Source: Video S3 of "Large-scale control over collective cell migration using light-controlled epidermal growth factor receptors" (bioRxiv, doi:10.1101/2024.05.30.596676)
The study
The authors use a light-controlled EGF receptor (OptoEGFR: a membrane-anchored FusionRed-Cry2 fusion carrying the intracellular part of EGFR, made to cluster by 450 nm light) in cultured human epithelial cell layers, and test what patterned light does to the cells.

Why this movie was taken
It tests a second cell line after RPE-1. MCF10A human breast epithelial cells express OptoEGFR and the Erk biosensor ErkKTR-iRFP, which is mainly nuclear when Erk activity is low and mainly cytoplasmic when it is high. Two panels show the same field; they are not labelled, but from their appearance the left is probably OptoEGFR (FusionRed) and the right ErkKTR-iRFP. The blue circle, about 200 µm across, marks the area given blue light; the rest is not illuminated. Clock is hh:mm after stimulation, 00:00 to 18:00, 109 frames (about 10 min apart if evenly spaced). Scale bar 100 µm.

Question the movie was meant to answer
Does local light change Erk activity and cell position or arrangement in this cell line, and if so where and when, inside and outside the circle?

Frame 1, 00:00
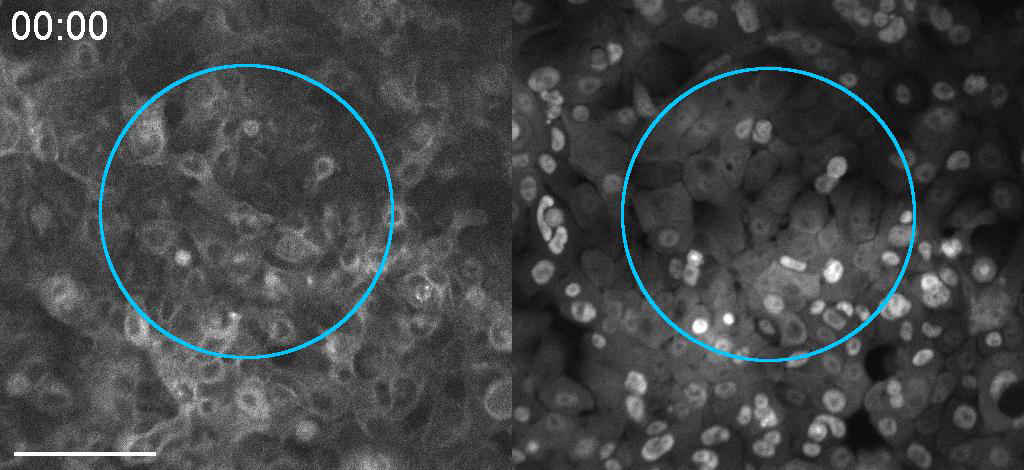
This is a layer of human breast epithelial cells in which each cell normally reads growth factor through EGFR: clustered receptors phosphorylate each other and drive Ras, Raf, MEK and Erk, which influences protrusion, contractility and division. Here blue light replaces ligand, since Cry2 clusters the receptor's intracellular part at the membrane. Active Erk phosphorylates ErkKTR, driving it out of the nucleus. The experiment asks whether switching on this pathway in one patch changes only those cells, or also moves and signals to unlit neighbours.

The cells express OptoEGFR unevenly, with signal at many cell outlines and around nuclei, so responses may vary from cell to cell. Outside the circle, most cells hold ErkKTR in bright nuclei, indicating low Erk activity, although a few show it in the cytoplasm. Inside, many cells in the upper and central part already spread the reporter through the cytoplasm, with nuclei dim or barely distinguishable, while scattered cells, especially toward the lower edge, keep bright nuclei. Erk is therefore probably already higher in much of the lit patch. KTR shuttles within minutes, so the first exposure may have preceded this image, but earlier spontaneous activity cannot be excluded without a pre-light frame. The layer looks largely continuous, with a few dark gaps outside the circle, and shows no obvious gathering around the patch.

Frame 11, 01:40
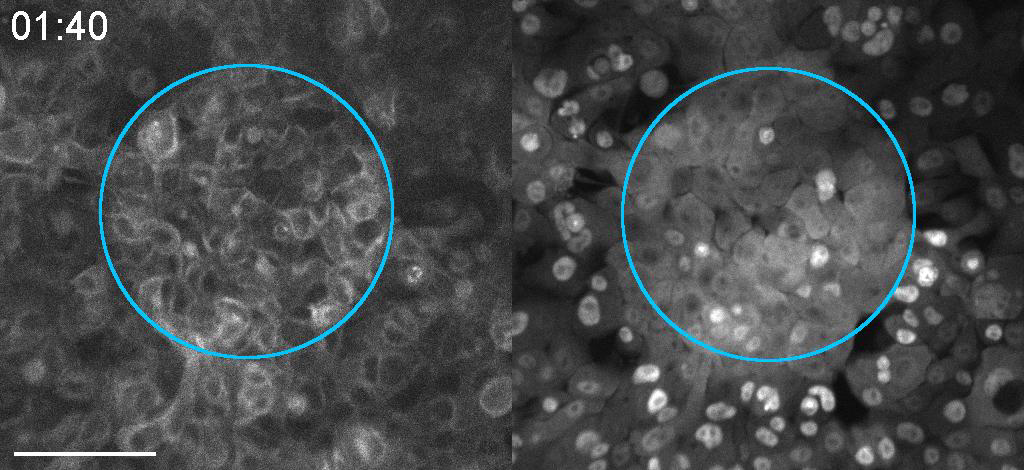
The lit cells have switched on Erk across most of the patch, and the whole layer around them is already moving in. By 00:20 many nuclei along the patch's lower part had lost ErkKTR to the cytoplasm, which supports light driving the response, while OptoEGFR sharpened at cell outlines inside but not outside, consistent with receptor clustering at lit membranes. Some cells just below the boundary also emptied their nuclei, whereas most cells farther out keep nuclear ErkKTR. The spread could reflect scattered light, shed EGFR ligands or mechanical pull; this movie cannot yet separate them.

From about 00:50 a few nuclei near the lower edge refill partly, so Erk probably falls again in those cells through feedback. A few compact nuclei stay bright throughout and may be weakly responsive or dying.

Unlit cells drift inward from the first hour, at roughly 5–8 µm/h and as far as the field reaches, and lit cells move toward the centre at a few µm/h. Distant cells therefore join the movement while most still keep ErkKTR nuclear, so high Erk in the moving cell itself does not seem necessary. A cleft inside the patch closes by 01:40, while nearby unlit cells stretch radially and gaps open beside the boundary. The lit cells are probably drawing together or attracting neighbours, and the brighter cytoplasm may mean they are thickening.

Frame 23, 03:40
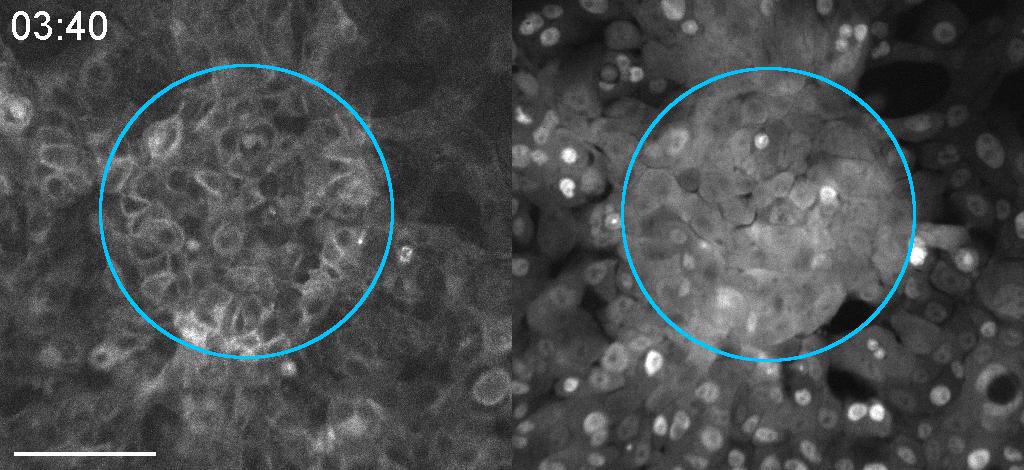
The lit cells are now pulling together into a compact, raised-looking island while keeping Erk on, and the surrounding sheet keeps flowing toward them at about 6–8 µm/h. Nuclei inside stay dim, and most of those that had refilled near the lower edge fade again, so that dip was not a lasting shutdown; two compact nuclei remain bright. OptoEGFR outlines are crowded and intense along the lower rim, consistent with tightly packed cells.

On the lower right, the island's edge becomes smooth and draws inside the illuminated boundary. A gap there widens until about 03:00, then unlit cells spread into it and divide it by 03:40. Another large gap opens beyond the upper right. The island moves away from some neighbours faster than they follow, so inward traction or contraction by lit cells probably strains and tears the sheet, though active migration of neighbours inward could contribute.

Several unlit cells below the patch and around the gap also lose nuclear ErkKTR. In MDCK sheets, stretch from leader cells and a redundant set of EGFR ligands both help pass Erk activation between cells (PMC8548211), so the cause remains open. Many more distant cells keep it nuclear.

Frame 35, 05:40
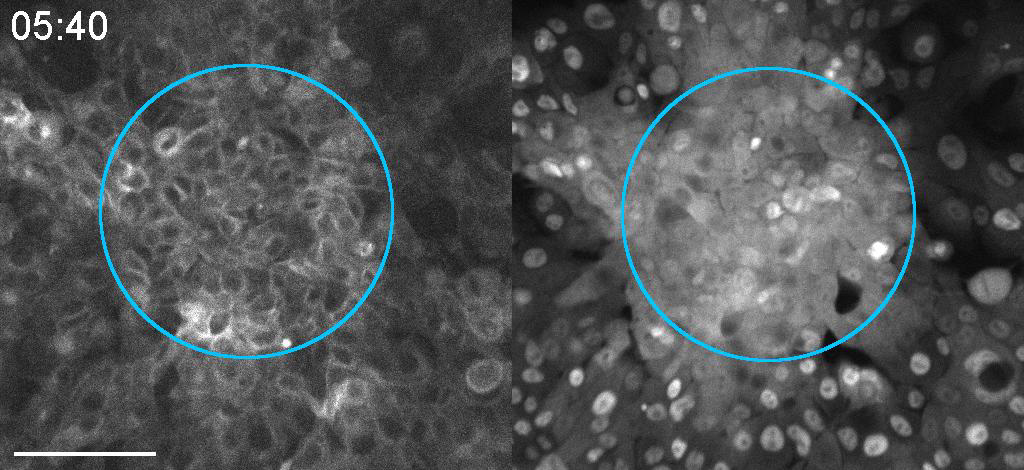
The lit island is now gathering the unlit sheet at its fastest: cells more than about 40 µm outside the boundary move inward at nearly 10 µm/h, slowing to about 5 µm/h as they near it. A bright, compact cell on the right boundary moves nearly 30 µm inside, others follow, and cells close around the lower-right gap until it is a small hole enclosed within the patch, with a separate slit below it. Because attached cells and compact, possibly dying ones move together, pulling by the island probably contributes, although guided crawling remains possible.

The lit cells pack more tightly, with smaller, denser OptoEGFR outlines, and most keep ErkKTR cytoplasmic, indicating sustained Erk activity despite crowding. A central cluster brightens throughout, perhaps as cells are squeezed upward.

Beyond the upper right, thin, spread cells now largely cover the former gap, with widely spaced nuclei, as if stretched to supply the inflow. Most distant cells retain nuclear ErkKTR, while cytoplasmic signal persists in a halo, mainly left of and below the patch. One unlit cell to the right rounds up with a dark midline, probably a metaphase plate, so its reporter cannot be read simply as Erk.

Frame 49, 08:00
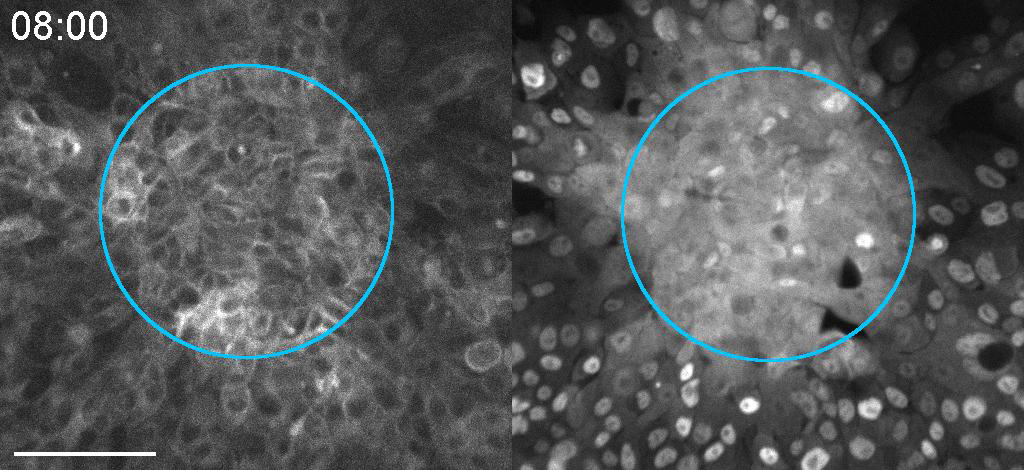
The lit cells keep Erk high and continue drawing the surrounding sheet inward, but the inflow slows as the island crowds. The enclosed hole is carried about 15 µm, ending about 10 µm deeper in the patch without closing, and the unlit cluster bordering the lower slit is carried nearly 20 µm up to the boundary. The bright compact cell moves only about 10 µm. Movement within the patch falls to 2 µm/h or less, whereas cells farther out still approach at about 6–7 µm/h, so tissue must be packing most near the boundary.

Inside, ErkKTR remains mostly cytoplasmic but cell borders are harder to resolve, and OptoEGFR outlines look more streaked and overlapping, consistent with a thicker, perhaps layered island. The bright central cells fade from view by about 07:10; they may have reintegrated or left the focal plane, so my idea that they were being squeezed upward is unproven. A few small nuclei appear bright, possibly cells whose Erk has dipped.

The rounded cell to the right was indeed dividing: two daughters appear by 06:00, then flatten, and both regain nuclear ErkKTR by 08:00. Most distant nuclei remain bright, so Erk activation still has not spread throughout the layer.

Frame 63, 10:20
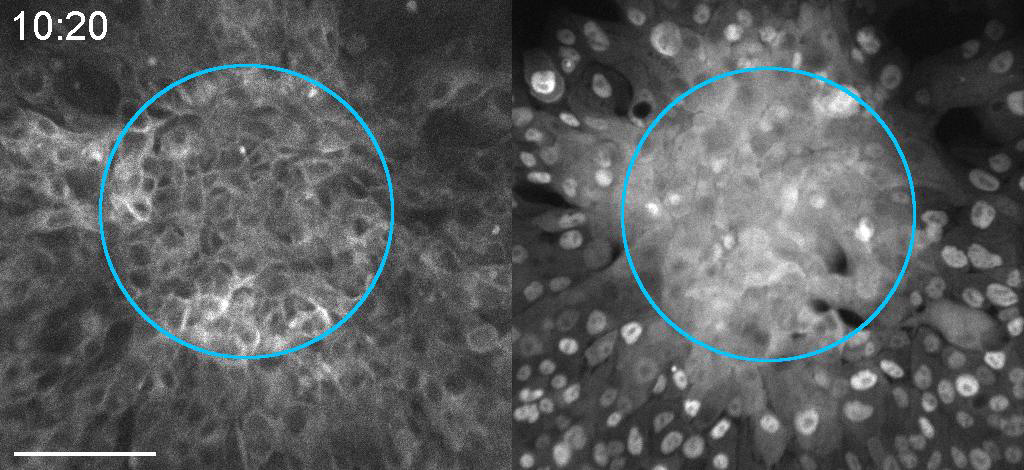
The lit cells keep Erk active and are probably piling into more than one layer as unlit neighbours are pulled in. ErkKTR remains largely excluded from nuclei inside, and from about 09:10 a bright curved ridge emerges in the lower half, suggesting cells folding or sliding over others. The hole narrows and blurs as cells close in or over it, while the lower slit is split by a cell bridge.

Inflow is uneven: OptoEGFR-rich cells on the left advance about 15–20 µm to the boundary, and the cluster below the slit enters the patch, while the bright compact cell on the right shifts less than 10 µm. Below, unlit cells stretch radially and more lose nuclear ErkKTR, extending the halo modestly; tension and shed ligand both remain possible causes.

Outside at lower right, a spread cell with a large vacuole-like space becomes a compact spindle between 10:00 and 10:20. It may be contracting after losing attachment or entering mitosis, so its diffuse reporter is not a reliable Erk readout.

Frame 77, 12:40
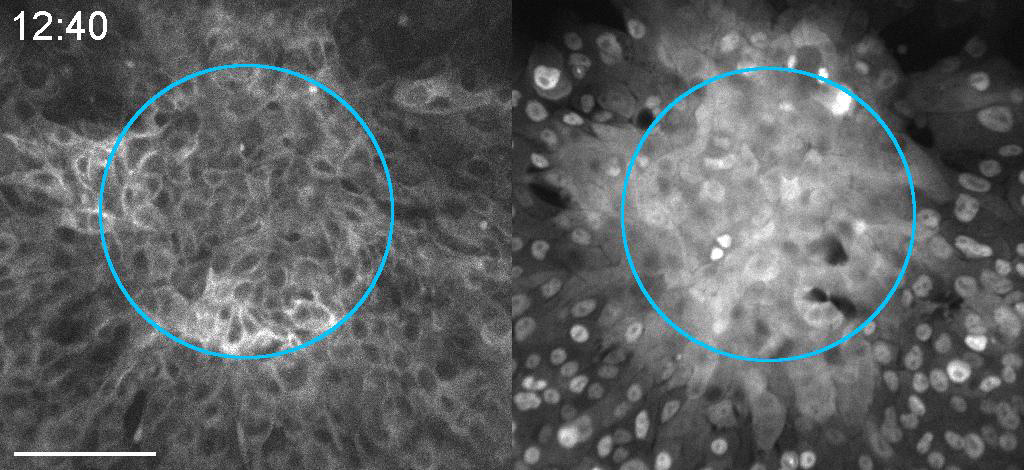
The lit cells still hold Erk high, with ErkKTR excluded from most nuclei, but the island itself now hardly moves while unlit cells keep arriving around it. Inside, movement falls below about 1 µm/h; cells more than about 40 µm outside still approach at about 5 µm/h, and those near the boundary at 2–3 µm/h, so crowding probably builds outward from the patch. The lower slit is carried about 10 µm inward and now lies wholly inside the boundary, yet neither it nor the hole seals. The curved ridge sharpens around 11:10, then blurs, so that fold probably relaxed or was covered.

The Erk-active halo broadens. Cells just below the patch become wide and lose nuclear contrast, and cells above and left also show more cytoplasmic reporter; many farther nuclei stay bright. This gradual, contiguous spread fits either a shed ligand or tension.

The spindle cell outside at lower right was dividing: it withdraws its tail and rounds up, a dark bar resembling a metaphase plate crosses it from about 10:30 to 11:00, and two daughters separate by 11:30. The gap it exposes is largely covered by 12:40.

Inside, a pair of compact bodies brightens from 11:30 and persists, probably dying cells or nuclear fragments rather than an Erk dip.

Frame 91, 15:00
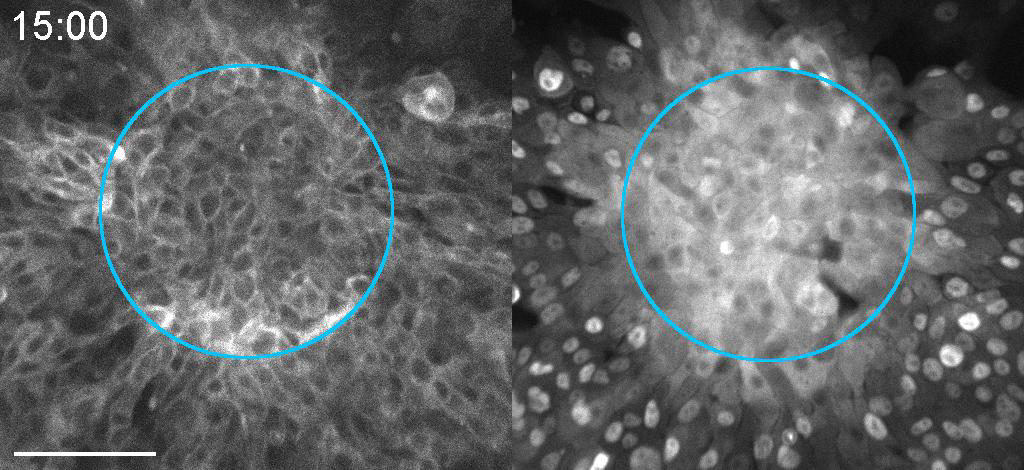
The lit cells hold Erk high and the island has settled into a packed, almost stationary state, but the surrounding sheet is still converging on it. Cells more than about 40 µm outside keep moving inward at about 5 µm/h, slow to 2–3 µm/h close to the boundary and stop inside, so newcomers pile up at the rim. ErkKTR stays out of most lit nuclei, while OptoEGFR outlines change from streaked to rounder and better resolved, as if crowded cells have stopped sliding past one another. The inner hole shrinks and blurs with little inward movement, and the lower slit loses its cell bridge, lengthens, then shortens by 15:00. The small gap at the upper-left boundary closes around 14:10.

OptoEGFR-rich cells concentrate along the lower and left boundary while signal in the interior stays about level, so the brighter rim is better explained by arriving cells jamming there than by receptor loss inside.

The Erk-active halo changes little overall: wide cells below narrow or dim, but beyond the upper right a large flat cell empties its nucleus of ErkKTR between 13:50 and 15:00.

Next to it, an elongated unlit cell rounds up by 13:30. Dark nucleus-like spaces and a dense central OptoEGFR patch persist in it to 15:00, so contraction or partial detachment is likelier than mitosis.

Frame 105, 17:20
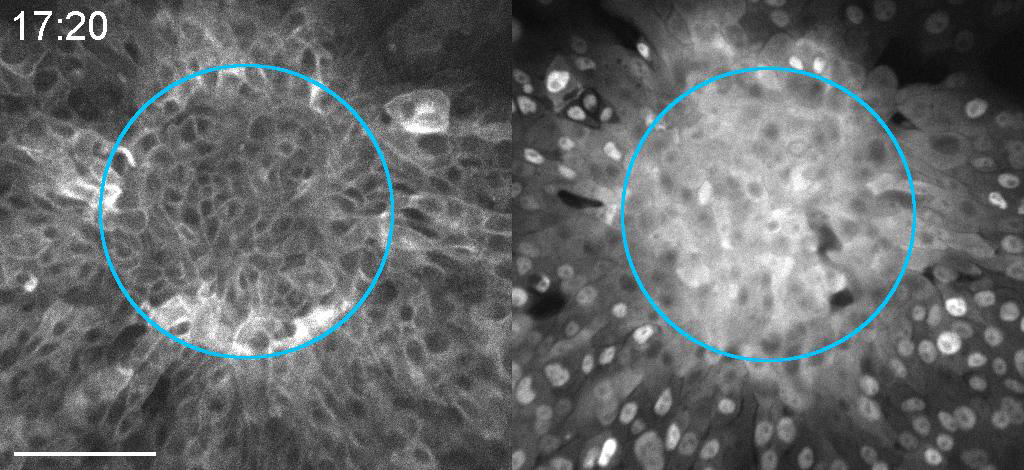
The unlit cells on both flanks now join the Erk response, so the halo widens again while the island stays packed and Erk-active. Left of the patch, several nuclei dim into the surrounding cytoplasm by about 16:10; right of it, cells that had held bright nuclei become elongated with cytoplasmic reporter by 17:20. The sheet outside still flows inward at about 5 µm/h, OptoEGFR outlines there are drawn out radially, and a slit left of the patch shifts about 10 µm inward, so the newly Erk-active cells lie in tissue that is still moving and probably under pull. Shed ligand could still contribute. Many farther nuclei remain bright.

Inside, a crack links the hole and lower slit from about 15:50 to 16:30, then cells separate them again by 16:50 and the slit shrinks, consistent with slow rearrangement under tension. The bright compact bodies fade. OptoEGFR intensifies along the lower rim, probably as expressing cells crowd there.

The rounded cell beyond the upper right becomes angular and spreads again without dividing, as expected if it had contracted rather than entered mitosis.

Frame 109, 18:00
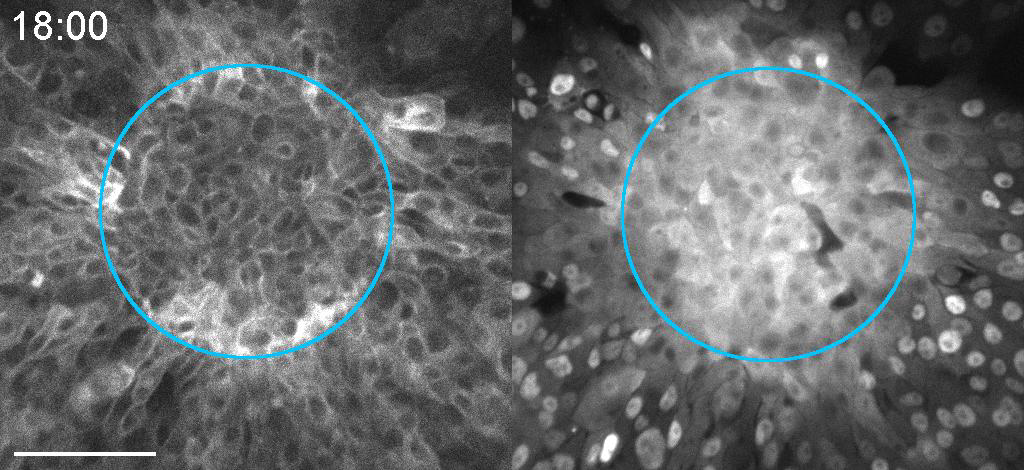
The lit cells end the 18 h still Erk-active and packed, with ErkKTR out of most nuclei, while single cells in the unlit halo keep switching. Below and left of the patch, two round nuclei that were bright at 17:40 lose their contrast by 18:00; one of them had only brightened since about 17:10, so Erk there probably dipped for under an hour and rose again. Elongated nuclei farther up the left flank and many distant ones stay bright. A large OptoEGFR-rich cell beyond the upper right draws out toward the boundary and flattens, and its reporter now shows dark nuclei, so it too is probably Erk-active. Its extension is consistent with continued inward pull, though crawling would look similar.

Inside, the hole lengthens and opens more clearly instead of sealing, and a bright cell appears above it from 17:30. The packed island is therefore still under tension or shifting, rather than fully jammed.

Overall, local receptor activation sustains Erk and gathers surrounding tissue into a dense island in MCF10A cells. Movement inside the island largely ends by about 10 h, but the unlit sheet converges from the first hour to the end, at about half its early speed. The Erk halo spreads slowly and unevenly; without blocking ligand shedding or contractility, this movie cannot say which carries it.

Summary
OptoEGFR lets light stand in for growth factor: clustered receptor drives Ras, Raf, MEK and Erk, and Erk activity expels ErkKTR from the nucleus. At 00:00 many lit cells already show cytoplasmic reporter; by 00:20 most remaining nuclei in the lower patch lose it, while most outside keep it. A partial dip from 00:50 near the lower edge reverses by 03:40, and Erk then stays high to 18:00.

Cells move inward from the first hour, inside the patch and across the unlit field. Distant unlit cells approach at about 8–9 µm/h for the first 6 h, then at about 5 µm/h to the end. By 03:40 the lit cells form a compact island, with gaps opening beside it; a gap is then carried inside as unlit neighbours stretch radially. The island crowds and probably thickens or layers, and movement within it largely ends by about 10 h. Newcomers then pile up at the rim, though holes inside still change shape. An Erk-active halo widens unevenly, while many distant nuclei stay bright. Contraction, directed crawling or both could power the gathering.

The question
Answered for where and when. Local light is followed by sustained Erk activity inside the circle (00:20, 03:40, 18:00), by crowding there, and by inward movement outside from the first hour to 18:00. Unlit Erk activation starts just below the boundary by 01:40 and becomes a broad but incomplete halo by 18:00. The match to the circle makes light the likely cause, although this movie has one field and no pre-light frame or unlit control.

It cannot show what drives the movement. The same study's other movies help: in Video S8, lit OptoSOS cells also switch on Erk but show almost no inflow, while OptoEGFR cells move inward at about 1 µm/h, so Erk alone is not sufficient. In RPE-1 cells (Video S7) gathering persists with the MEK inhibitor cobimetinib, the sheddase inhibitor TAPI-1 and blebbistatin, but not with gefitinib or the PI3K inhibitor PI-103. Whether MCF10A cells share these needs is untested here, as is whether ligand, tension or scattered light activates neighbours.

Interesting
Unlit cells flow inward from the first hour, far beyond the Erk-active halo. Most have nuclear ErkKTR while they move, so they may be pulled, or guided by a cue other than their own Erk. Sure of the order, unsure of the cause. Test by cutting the sheet outside the circle, or with OptoEGFR-negative neighbours and PI3K inhibition.

OptoEGFR at the rim and in cells just outside becomes much brighter than in the interior (15:00, 18:00). The interior rises until about 10:20 and then stays level, so crowding of expressing newcomers at the rim explains more than loss of receptor inside; internalisation could still offset further accumulation. Fairly sure of the pattern, less of the cause. Test by photoconverting receptor and with lysosome inhibitors.

The Erk halo expands over hours and unevenly, without an obvious travelling wave, and one nucleus in it appears to dip and recover within an hour (17:10–18:00). Shed ligand or stretch could sustain it. Fairly sure of the spread, unsure of the carrier. Test with metalloprotease inhibitors, ligand-blocking antibodies or myosin inhibition.

A hole is carried into the crowded island and reopens by 18:00 instead of sealing. Neighbouring cells may be pulling against each other despite crowding. Sure that it persists, tentative about tension; it could be a lumen or a fold. Test with confocal stacks, junction markers and laser cuts.

